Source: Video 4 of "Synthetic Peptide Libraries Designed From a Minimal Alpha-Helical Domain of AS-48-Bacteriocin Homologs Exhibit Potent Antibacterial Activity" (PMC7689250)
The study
The authors take a 25-amino-acid helical region of the bacteriocin enterocin AS-48 and of related sequences from three other bacteria, make libraries of synthetic variants with amino acid substitutions, and test how they act on bacteria and on eukaryotic cells.

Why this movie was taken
It belongs to a set of live recordings used to look into how chosen peptides act. E. coli BL21 expressing GFP (green, inside the cells) were mixed with 16 µM peptide in PBS and imaged at 37°C on an inverted microscope; only the green channel on black is shown, in a single panel. The file has no descriptive caption, so the peptide is unsure: five were filmed, four candidates and one negative control (syn-xiamencin-2), and figure order would make this one syn-sordellicin-43. One image every 10 min, printed clock 0 to 480 min, 49 frames. Scale bar 10 µm.

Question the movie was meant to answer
Does the GFP fluorescence of the bacteria change during 8 h with the peptide, and if so, how and when?

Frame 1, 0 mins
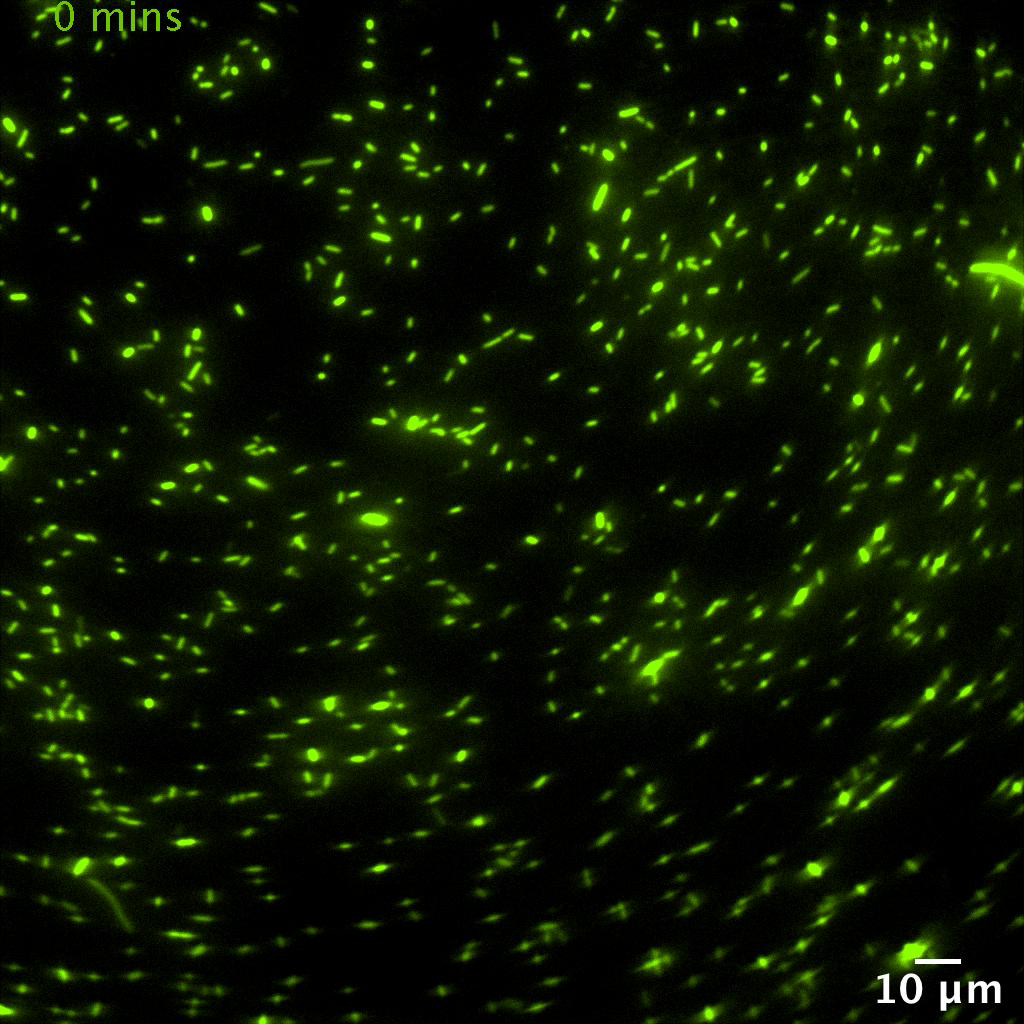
These E. coli BL21 cells carry GFP as a soluble cytoplasmic protein of about 27 kDa, too large to cross an intact inner membrane, so each cell's brightness reports how much folded, fluorescent GFP it still holds. The cells sit in PBS, which gives them no carbon or nitrogen source, so sustained growth and much new GFP synthesis are unlikely. The added peptide derives from a membrane-active helix of AS-48-like bacteriocins. Cationic helices of this kind typically bind the anionic lipopolysaccharide, cross the outer membrane and disturb the inner one. Large breaches or lysis should release GFP and darken cells. Small pores that pass only ions could kill while leaving GFP inside, so fluorescence reports protein retention rather than viability.

At the start, hundreds of cells retain GFP: most are short, separate rods about 2–3 µm long, filled evenly with signal against a dark medium, with no sign of mass leakage. Expression already varies widely, from dim rods to very bright, swollen-looking cells, probably reflecting uneven induction or plasmid load. A few filaments exceed 10 µm, suggesting blocked division before filming. The spindle-like outlines in the lower field are probably optical distortion. With no earlier frame, any immediate peptide effect cannot be judged.

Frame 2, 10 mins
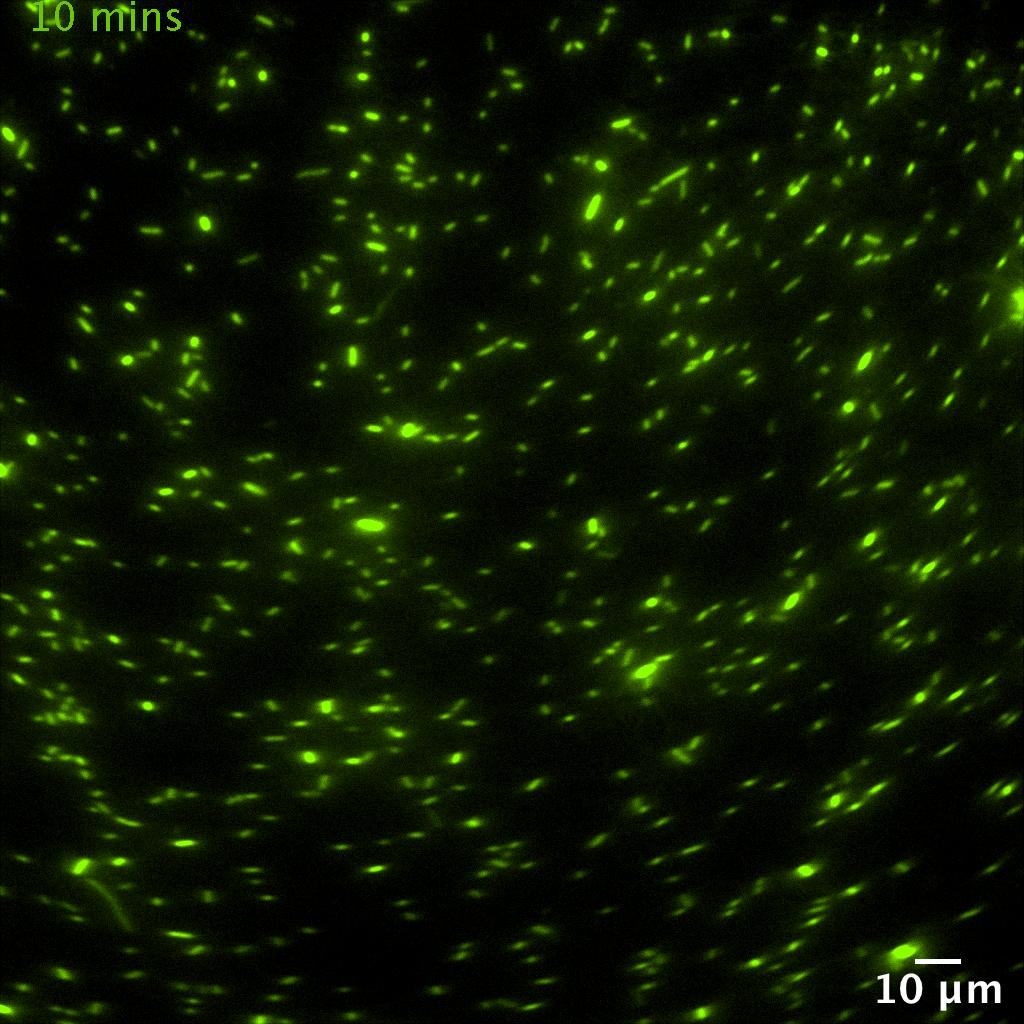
Most cells hold on to their GFP through the first 10 minutes with peptide, so the inner membrane of the population has not opened widely enough to release a 27 kDa protein en masse. A minority has already lost it: about one rod in ten disappears, scattered over the whole field, while immediate neighbours stay in place. Roughly a quarter of these leave a much fainter body. Fast lysis would look like this, since freed GFP disperses within seconds, but whole cells lifting off would too. No cell visibly elongates or divides, as expected in PBS.

The remaining cells also dim together, by about a quarter at their peaks, while a soft haze between them brightens. A focus change explains such a shared shift; released GFP could add to the haze, but this movie cannot separate the two.

Some cells are evidently loosely attached: a bright rod and a faint filament appear between cells that stayed put, and the very bright filament at the right margin has largely left view, leaving a glow at the edge. Such arrivals are few, about five against more than forty losses.

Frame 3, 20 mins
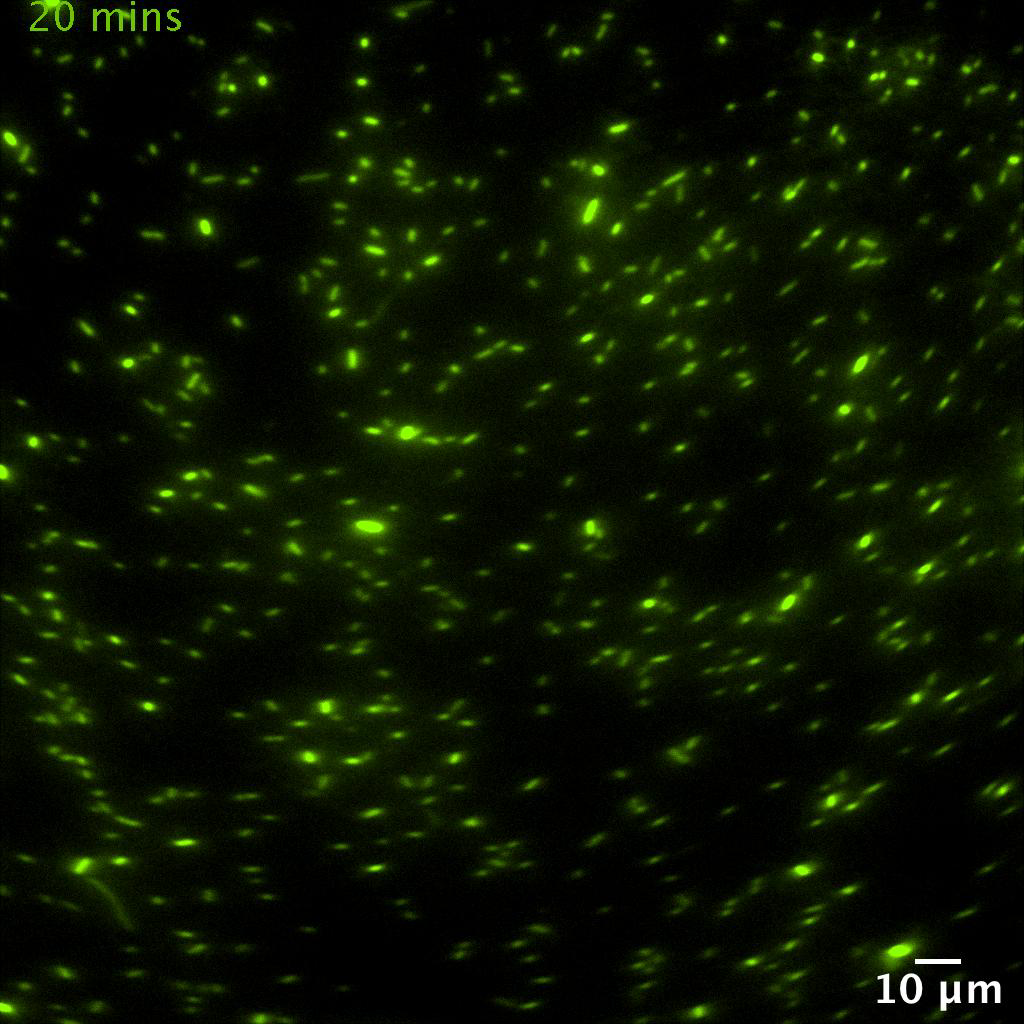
Most cells still keep their GFP at 20 minutes, so the peptide has not caused sudden, population-wide loss of the inner membrane barrier. The main change is again all-or-none loss of individual cells, at about the same pace as in the first 10 minutes: nearly one cell in ten goes. The very bright cell in the lower cluster right of centre disappears completely while its dim neighbours stay in place, and several dozen ordinary rods vanish across the field, including one beside a surviving partner.

Lysis could do this, since freed GFP would disperse long before the next frame, but so could detachment. A bright rod has newly appeared among settled cells in the upper half, which shows that whole cells are still moving, though arrivals remain far fewer than losses. The glow at the right margin has left its earlier spot, uncovering small rods, which fits the earlier reading that the bright filament moved away.

The remaining cells dim together by about another fifth, with little spread between them. A shared shift of this kind points to the softer focus rather than to leakage, which should differ from cell to cell. No cell visibly grows or divides.

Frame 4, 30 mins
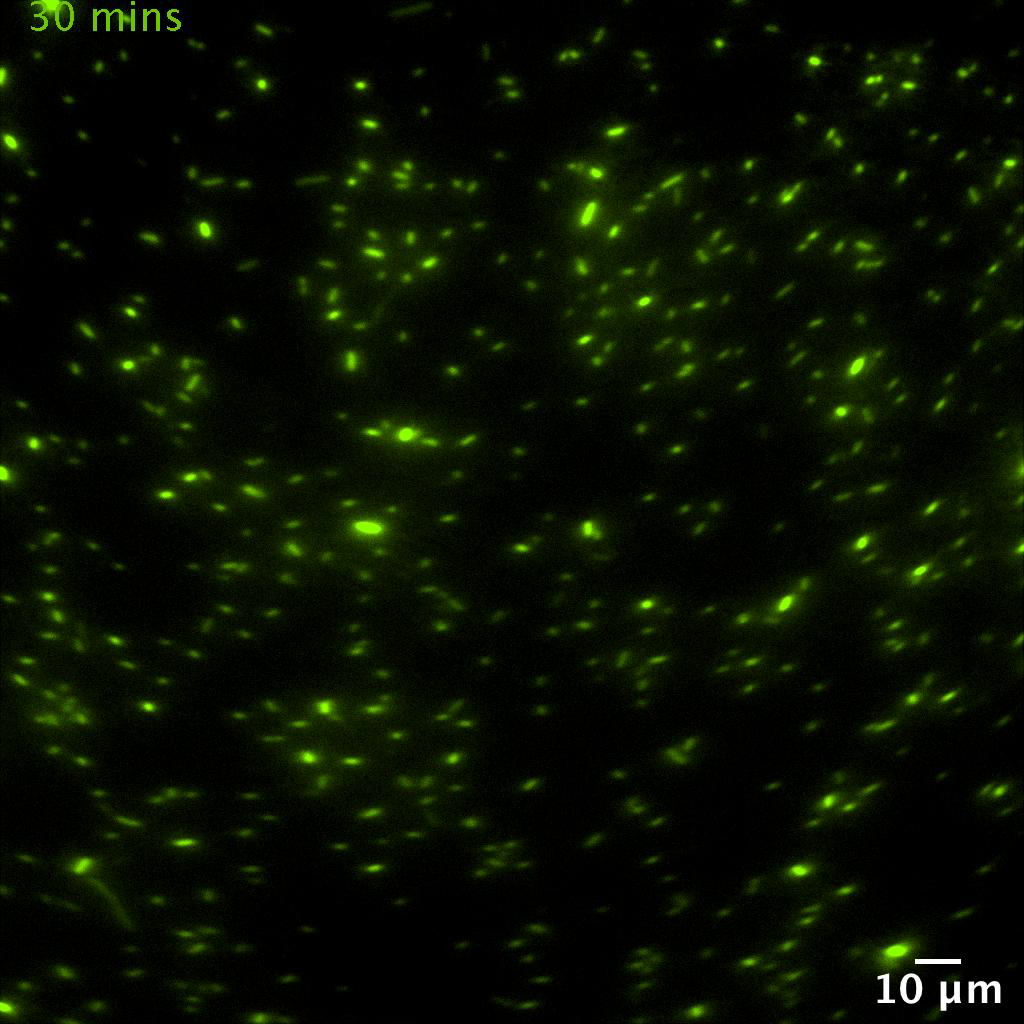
The population goes on losing individual fluorescent cells, at a pace no slower than in the first 20 minutes: about one cell in eight goes in this interval. Many ordinary rods disappear across the field, including two from the short row of rods above centre, one from the chain beside the bright round cell, and a bright rod near the upper left. Most surviving neighbours keep their position and shape and dim only slightly and together, so the losses are not a shared, gradual fading.

Membrane failure in one cell at a time could produce this, because a large breach would empty a rod of GFP well within ten minutes. A roughly constant chance of loss per cell from the start suggests that the peptide does not need a long lag to act, if the peptide is the cause. Detachment would look the same, and a bright cell newly present at the upper left margin shows that whole cells still move, but losses outnumber arrivals by dozens.

The largest bright cells persist, but so does the dim filament at the lower left, so low GFP content alone does not decide which cells vanish. No growth or division is visible.

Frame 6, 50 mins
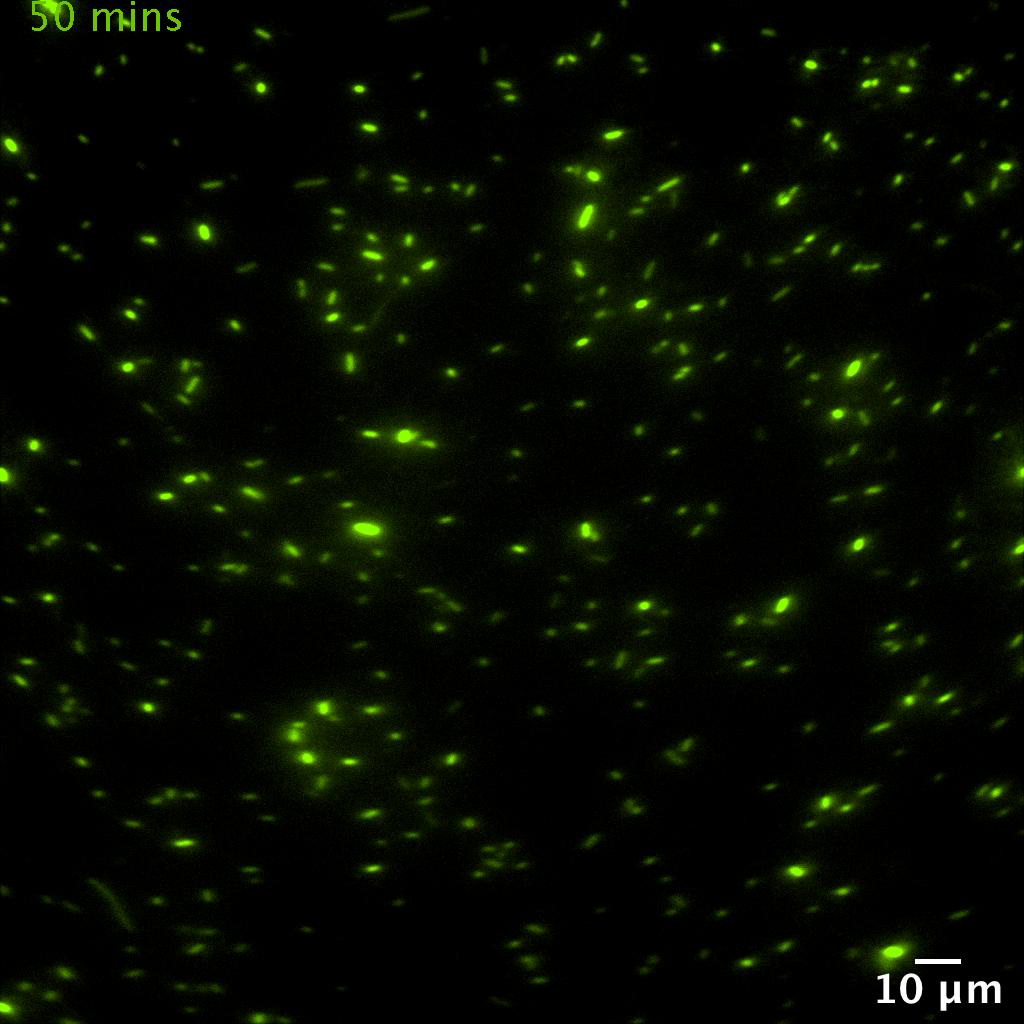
The bacterial population keeps losing GFP-bearing cells one by one, and many ordinary rods have gone across the field since 30 minutes. Among them are two bright rods near the right edge and the bright cell beside the faint lower-left filament, whereas the filament itself stays. Survivors look sharper and the largest cells remain bright, so defocus of the attached layer does not explain the losses and general bleaching is unlikely.

One rod just below the large bright rod right of centre in the upper field is informative: it was still bright at 40 minutes, but only a dim rod remains in its place at 50. That fits rapid, incomplete GFP release through a damaged envelope, though tilting or replacement by a dimmer cell is possible.

Detachment clearly contributes too. The bright cell newly seen at the upper-left margin at 30 minutes has gone, and another has appeared in the lower cluster left of centre. Lysis is therefore plausible but unproven without an untreated control.

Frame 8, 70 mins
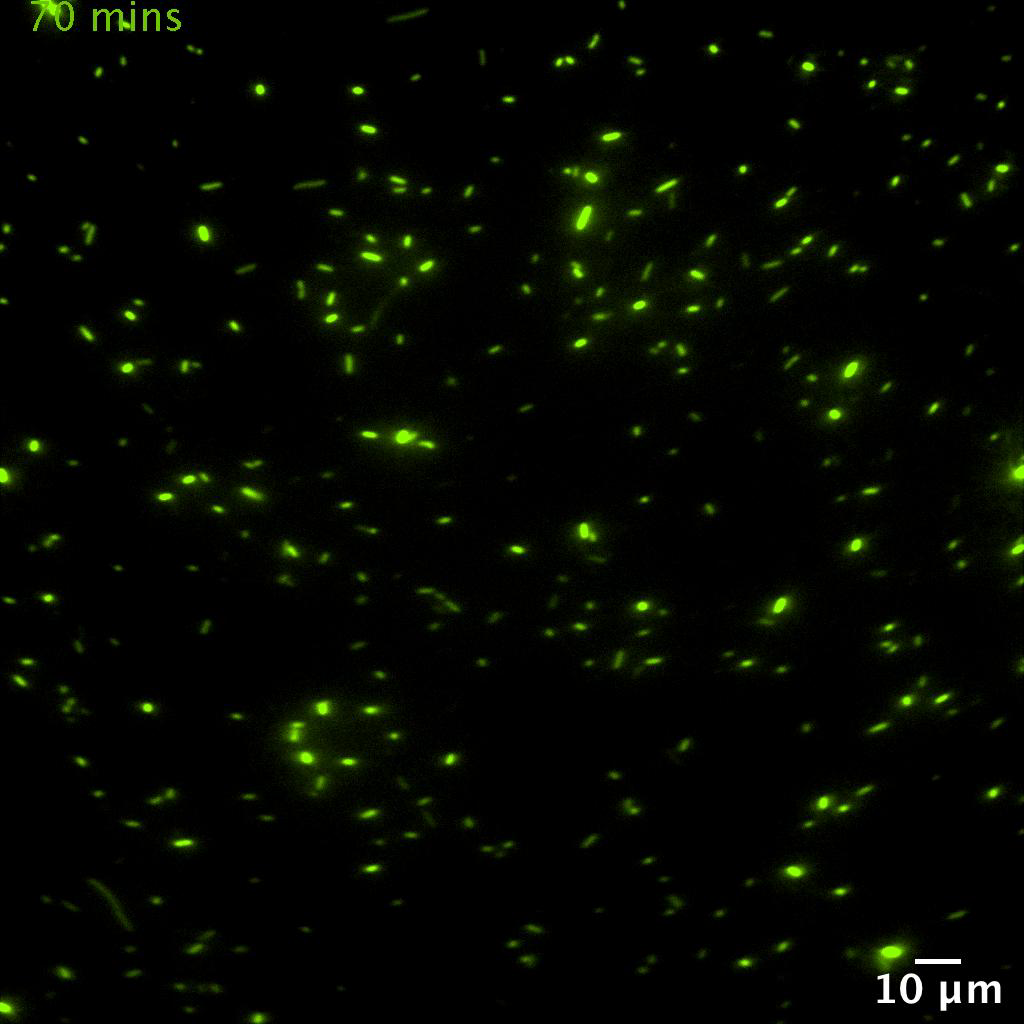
The population is still losing GFP-bearing cells one at a time, and now one of the largest goes. The very bright, swollen cell left of centre is unchanged at 60 minutes, yet by 70 only a thin, dim rod lies in its place. Such an abrupt drop fits a large envelope breach that leaves a ghost with residual GFP, but the bright cell may instead have detached and uncovered a dim neighbour hidden by its glare. A rod above the chain around the bright round cell also turns from bright to faint between 60 and 70 minutes, although it shifts slightly and blurs, so it may be lifting off.

Whole cells still move: a bent pair settles in the upper left by 60 minutes, and a bright rod arrives among the upper-right cells by 70. Most other survivors stay sharp and bright, as does the dim lower-left filament at its low level, so loss remains cell by cell rather than a shared fade, with no visible growth.

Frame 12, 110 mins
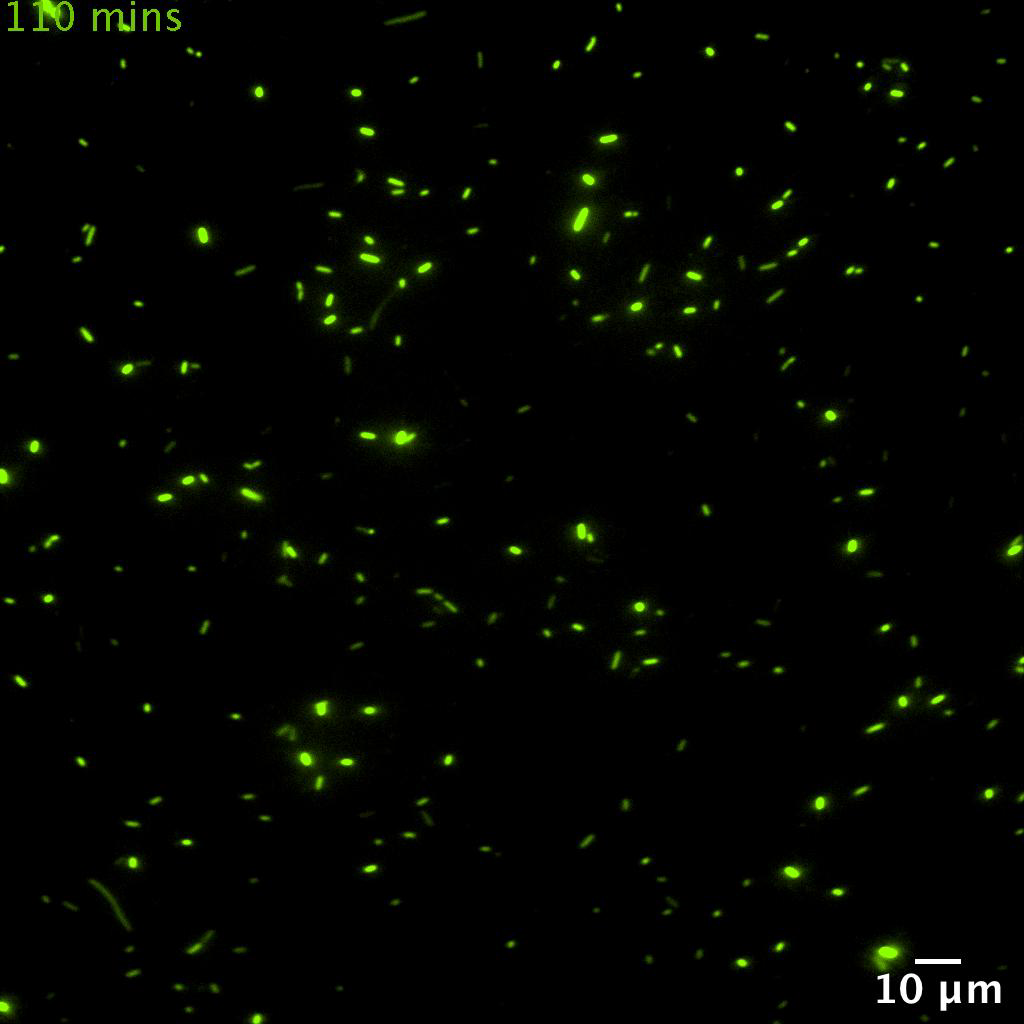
GFP loss continues cell by cell, and several cells now dim where they sit, which strengthens the case for envelope damage. An upright rod between the curved filament and the chain below it, and a cell on the left of the lower-left ring, each lose more than half of their peak signal between 80 and 110 minutes, step by step over about 30 minutes, and remain as dim bodies at the same spots. Neighbours stay bright and sharp, so this is not defocus or shared bleaching. The slow fall suggests a smaller or gradually widening breach than the one that empties a cell within a frame.

The largest cells fail abruptly. The swollen cell at right centre below the lower cluster vanishes between 80 and 90 minutes; the one in the right-hand group holds steady until 100 and is gone by 110. Each leaves a very faint streak near its place, which could be a nearly emptied ghost or a dim neighbour freed from glare, so detachment remains possible.

A bright rod newly seen at the lower left by 90 minutes shows cells still move. Many rods keep their GFP, with no visible growth.

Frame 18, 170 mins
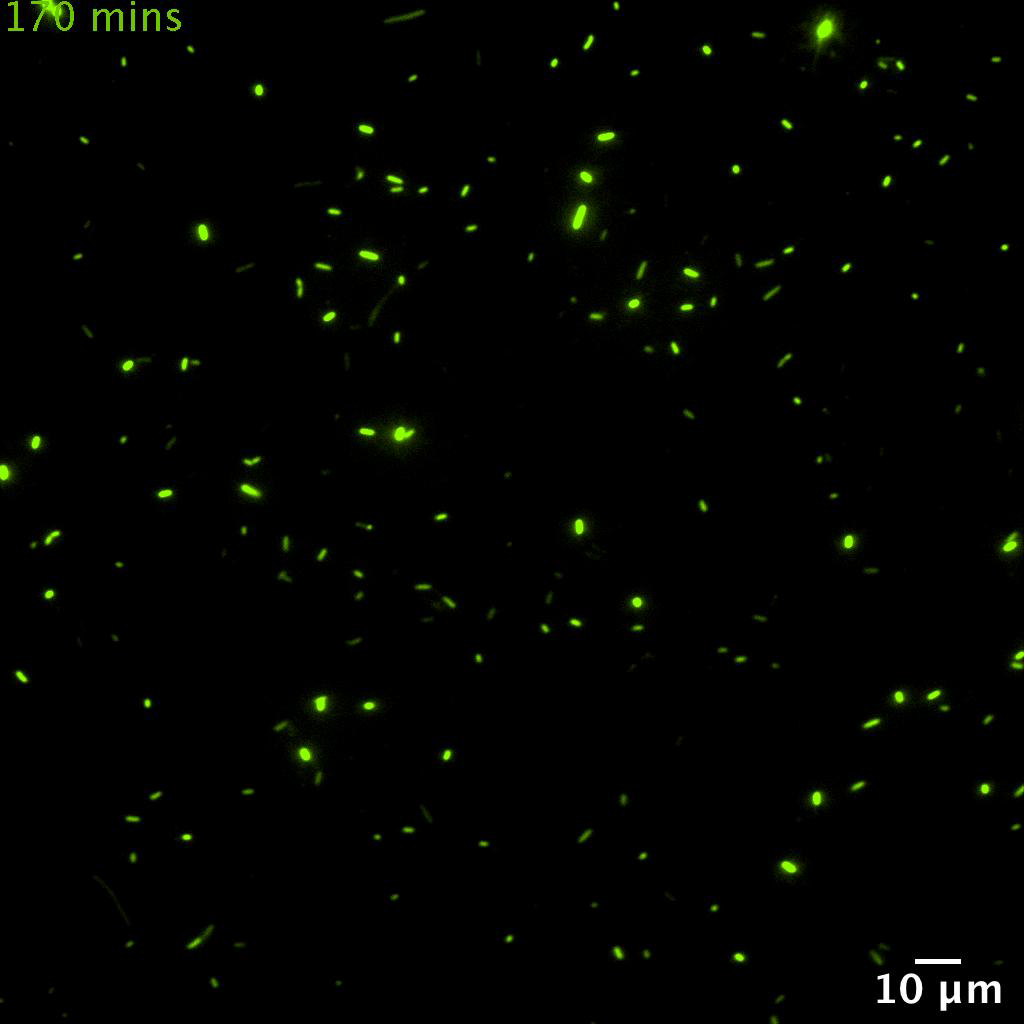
Individual cells continue to lose GFP, and the clearest case yet argues for envelope failure rather than detachment. The long lower-left filament keeps a steady signal until 150 minutes, loses about two thirds of it by 160 and half of the remainder by 170, when it is a barely visible ghost with the same curve in the same place. The filament thus empties over tens of minutes, as GFP leaking through a limited breach would, while the peptidoglycan sacculus probably preserves its shape.

A bright rod above the curved filament follows another course: between 110 and 120 minutes it falls to about a third at the same position and angle, drops a little more, then stays faint for the rest of the interval. A sudden breach that frees most of the GFP and leaves some trapped would produce this fast drop followed by a near-plateau.

Other losses remain ambiguous. The huge cell beside the scale bar disappears between 140 and 150 minutes, leaving dim rods that its glare may have hidden. A very bright cell settles near the upper-right cluster by 130. Many neighbours stay bright, opposing shared bleaching, but the peptide's role still needs the control.

